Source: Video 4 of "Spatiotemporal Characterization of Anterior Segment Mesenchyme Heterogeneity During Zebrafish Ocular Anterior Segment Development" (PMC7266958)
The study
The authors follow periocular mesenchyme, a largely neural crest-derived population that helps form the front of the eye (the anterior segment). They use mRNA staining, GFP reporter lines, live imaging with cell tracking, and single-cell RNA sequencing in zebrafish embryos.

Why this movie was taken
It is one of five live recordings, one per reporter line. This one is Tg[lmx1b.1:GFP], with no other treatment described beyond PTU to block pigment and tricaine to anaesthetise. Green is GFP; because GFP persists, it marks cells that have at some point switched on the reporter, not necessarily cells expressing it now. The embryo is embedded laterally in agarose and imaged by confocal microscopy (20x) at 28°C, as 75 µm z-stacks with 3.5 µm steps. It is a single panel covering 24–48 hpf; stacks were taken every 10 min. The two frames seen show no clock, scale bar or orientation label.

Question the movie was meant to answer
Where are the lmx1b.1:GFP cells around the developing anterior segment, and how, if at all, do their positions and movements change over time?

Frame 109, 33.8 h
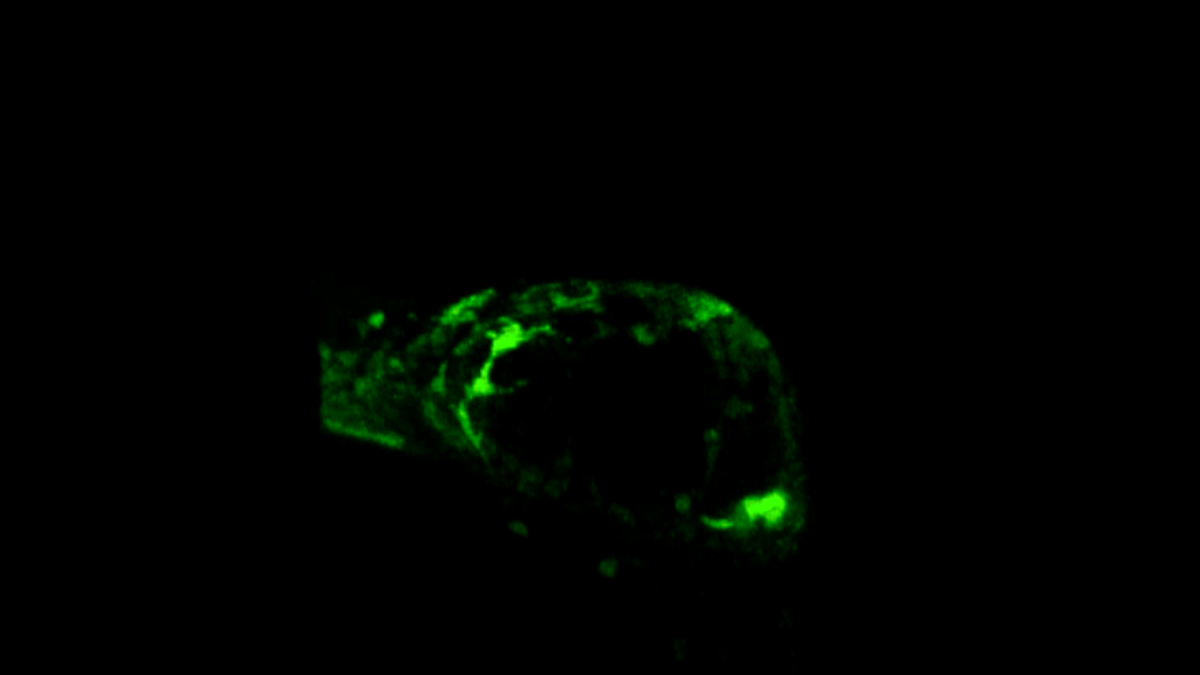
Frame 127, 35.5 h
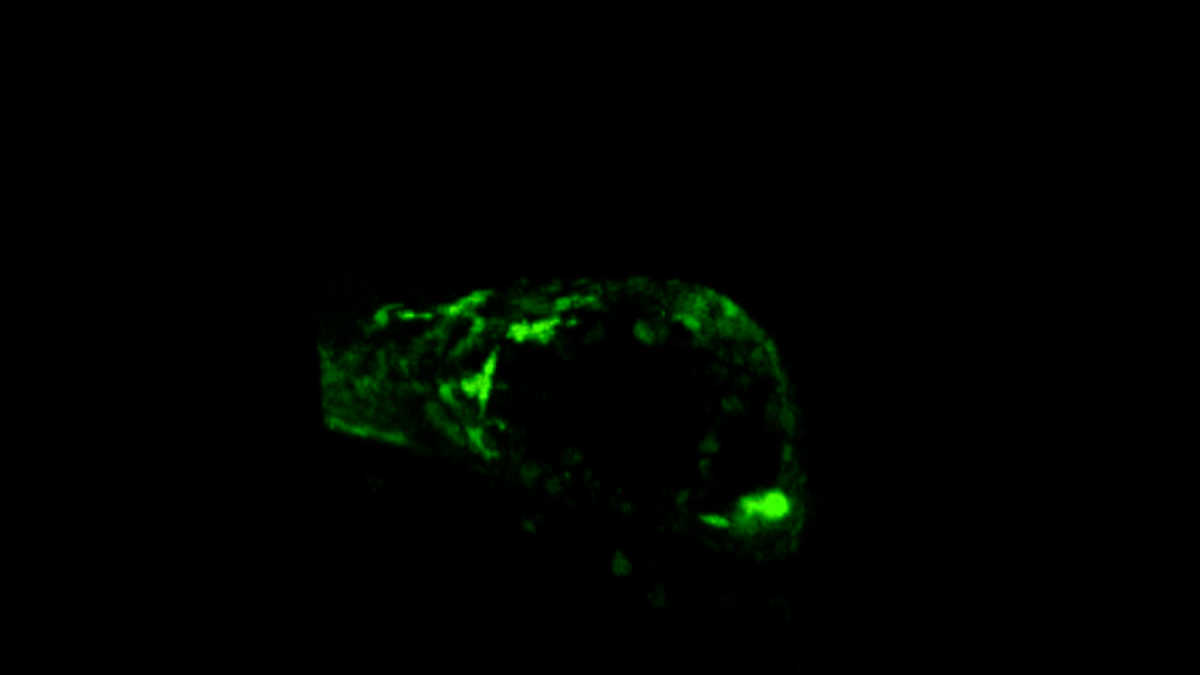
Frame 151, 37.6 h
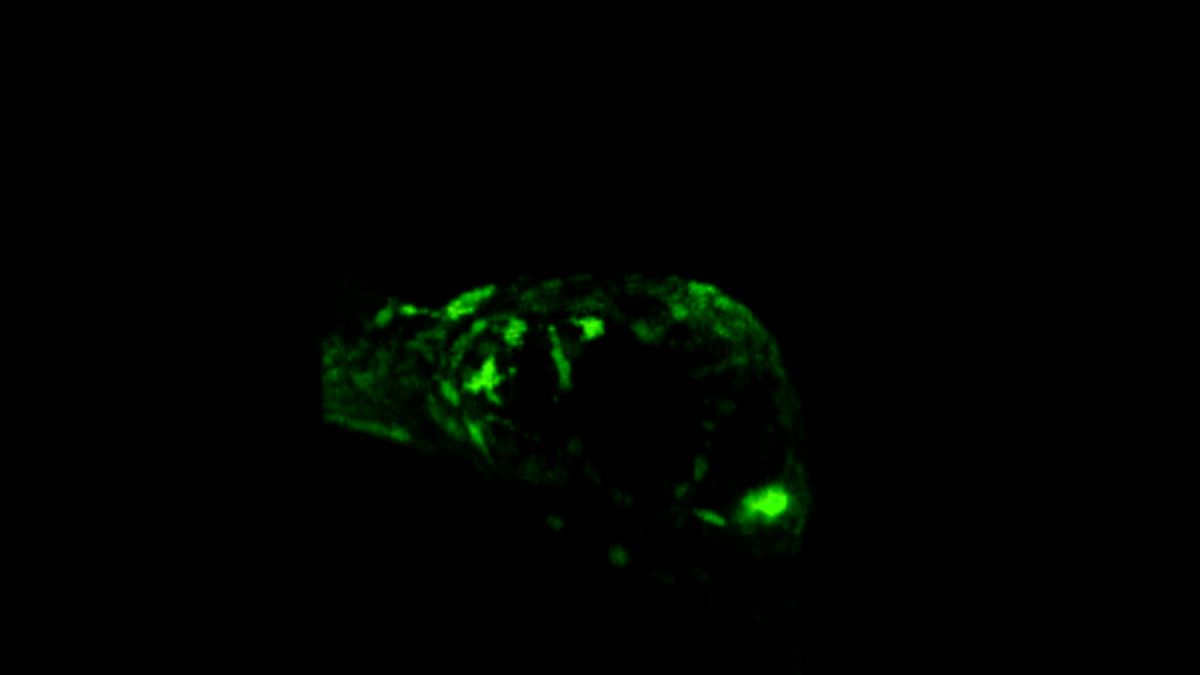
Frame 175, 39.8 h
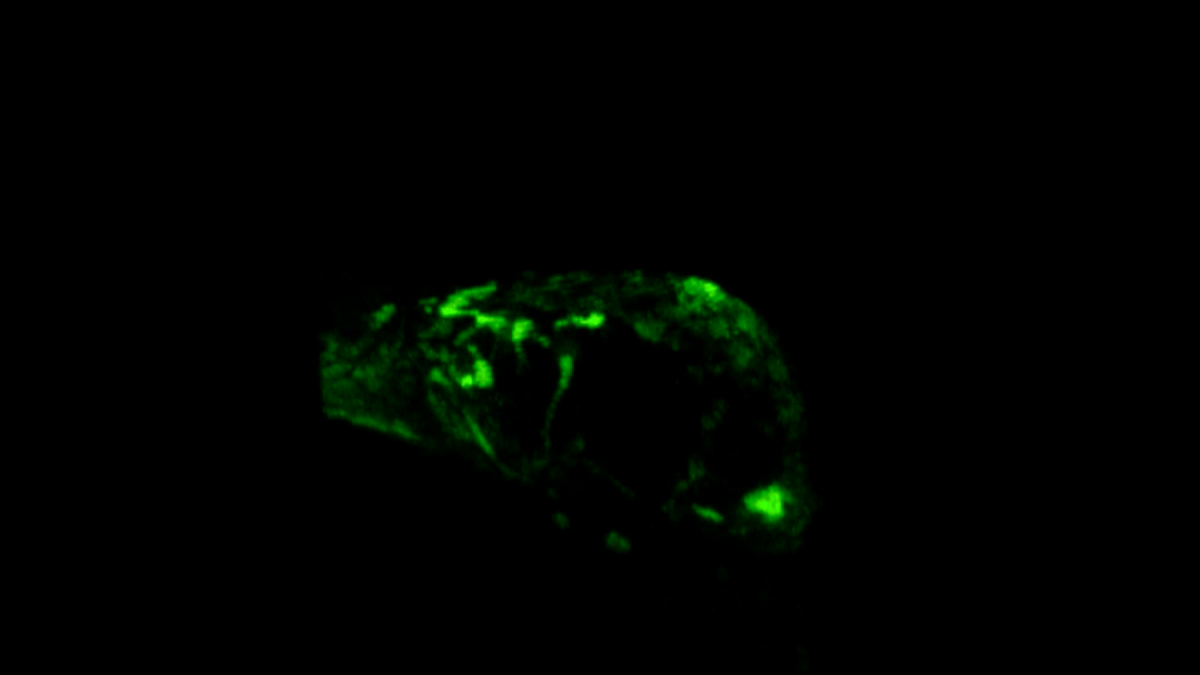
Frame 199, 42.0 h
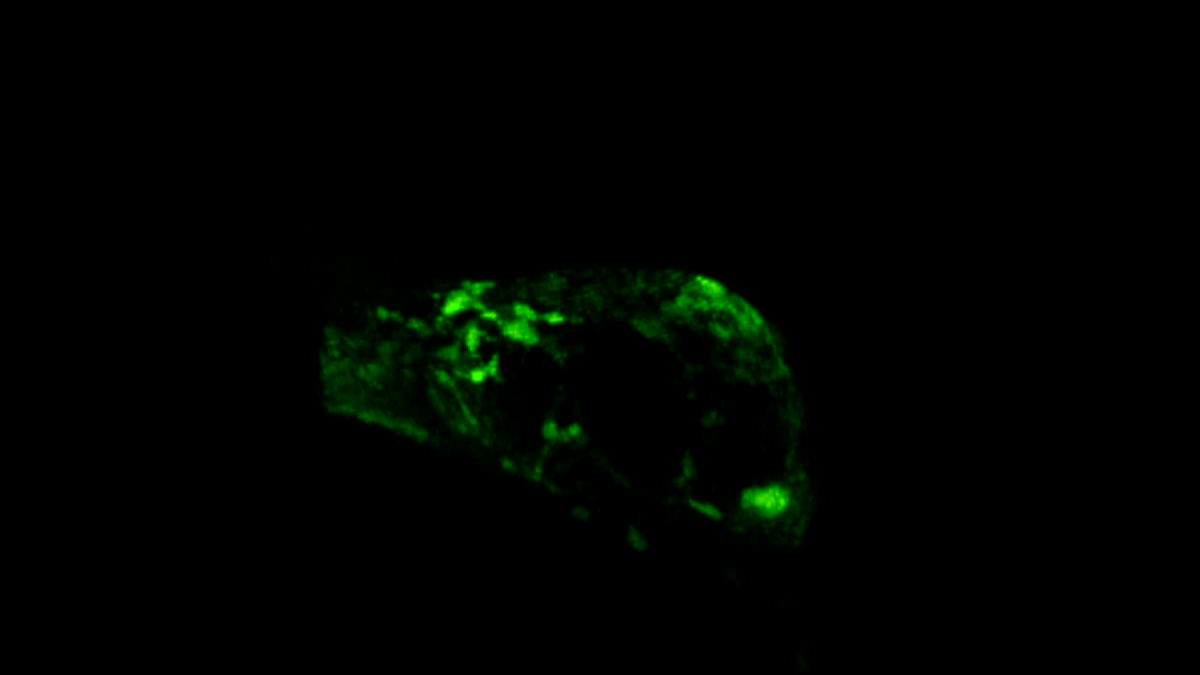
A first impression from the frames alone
A rostral cell may use the same tail-first route to the ventral margin, hours before the caudal cell. Seen: the isolated rounded cell on the rostral side, which held position from about 27 to 32 h, grows a thin tail toward the ventral margin at 32.9-33.8 h. Through 34.9-37.6 h the label becomes a faint beaded column, and a body lies lower, next to the ventral margin, from about 37.6 h and again at 42-43.2 h. Inference: this mirrors the caudal sequence of process to the ventral margin and body later, so single cells on both flanks may descend the disc border toward the ventral eye. The notes follow the thin tail but not its possible outcome. Known: periocular mesenchyme has an entry and remodelling site at the ventral optic (choroid) fissure, so convergence there would make sense. The label is dim and identity across 34-38 h is uncertain.

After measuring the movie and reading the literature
Nasal eye cell moves down behind its tail
On the nose side of one zebrafish embryo's eye, a glowing cell put out a thin downward process and a glowing cell body then appeared lower along it over about four hours, probably the same cell moving, which would be one example of the top-to-bottom movement these eye-forming cells are already known to make.

The tests that would decide this (3D tracking, single-cell label, fissure marker, further lmx1b.1 embryos) could not be run. What follows rests on one descent in one embryo.

Periocular mesenchyme cells enter the front of the zebrafish eye mostly from above and spread downward. The first reader proposed that a rostral cell sends a tail down, its body follows, and this leads to the ventral fissure.

The core observation holds. The file has about 45 distinct images, so the step is about 33 min. A rounded cell holds position from 27 to about 34 h. A process appears at 32.5 h and its tip is about 40 px below the body by 33-34 h. From 34 to 37.4 h two lumps lie on one strand; then a single body is left about 36-40 px lower. Seat signal falls from 162 to 27 while the signal below rises from 28 to 123. The eye drifts the other way.

That one cell moved into its own process is inference, about 60% likely. Against it, the summed signal varies between 135 and 190, and the upper neighbour, joined by a thin bridge, fades from 113 to 54 over the same hours, so a relay of two cells remains possible.

Two parts need correction. The body nearest the ventral margin was already there while the first cell was in its seat. The visible tail ends about 20 px short of that spot and the body stops at y about 470; the ventral spot moves up and the two become one peak by 41.2 h. The caudal cell is alike only in outline, and its identity is also uncertain. Convergence on the fissure is untested.

No event was measured in the four other reporter movies. By eye, foxd3 shows a tailed body at successively lower positions and foxc1b shows elongated cells in stills; sox10 and pitx2 cannot be scored.

The source paper reports the population version: dorsal-to-ventral movement, pausing and filopodia. Fig 4A is mirrored and places the movie's right side as nasal; the cell is not resolvable there. Movie S9, titled lmx1b.1 tracking, matches the sox10 tracks in Fig 4B. Others have shown neural crest travelling beside and through the fissure and mesenchyme extending processes there.

Verdict: a real but single example, most likely of known behaviour. Whether successive cells use the same stopping places is open; the original stacks and the other nine embryos could settle it.

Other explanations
Two-cell relay (about 30%): the lower lump is the first cell and the middle lump at 35-37 h is the upper neighbour or its process. For: thin bridge from about 35 h; neighbour box falls 113 to 54; the three-box total falls. Against: the neighbour stays a distinct peak at y about 406-408 to 39.5 h. The first cell would still have descended.
Division (about 5%): two lumps on one strand. Against: one body remains; the paper's text reports little to no pH3 (its Fig S3 not opened).
Ventral body came from the margin (about 5% for the y 470 body; supported for the lower spot at y 498): the lower spot pre-exists and moves up, but both are separate peaks from 37.4 to 40.6 h.
Artefact (under 5%): repeats only coarsen time, drift has the wrong sign, the cell is unsaturated, and fading cannot raise the lower signal.

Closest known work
Nearest: PMC7266958 (opened in large part): same movie and line; population-level dorsal-to-ventral migration, pausing, filopodia. Left as new: only one cell's detailed sequence.
PMC5308778 (passages opened): foxd3:GFP time-lapse, 30-60 hpf, cells travel adjacent to and through the ocular fissure; different reporter, fissure outlined.
PMC5826230 (passages opened): motile mesenchyme cells inside the choroid fissure extend processes; lmx1b.1:GFP imaged, data not shown; not the nasal flank.
PMC7323998 (passages opened): second neural crest wave enters dorsally, cells with filopodia; sox10 label.
PMC8920261 (passages opened): neural crest at the fissure in dzip1 mutants; no flank descents in passages read.
PMC7490296, PMC11790904 (not opened, search abstracts only): leading process then cell-body translocation in neurons.

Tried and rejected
Drift, repeated frames and fading as causes. Video_9 as a track of this cell: matches the sox10 panel. Whole-frame phase correlation alone for drift: replaced by the bright mass. Column tip after 35.7 h: unreliable, gaps break the column and the ventral cell enters the box. The ventral margin body as the outcome of the descent: it pre-exists. pitx2 as a negative control: too few cells there. Signal conservation as proof of one cell: rejected, the sum varies and the neighbour fades.

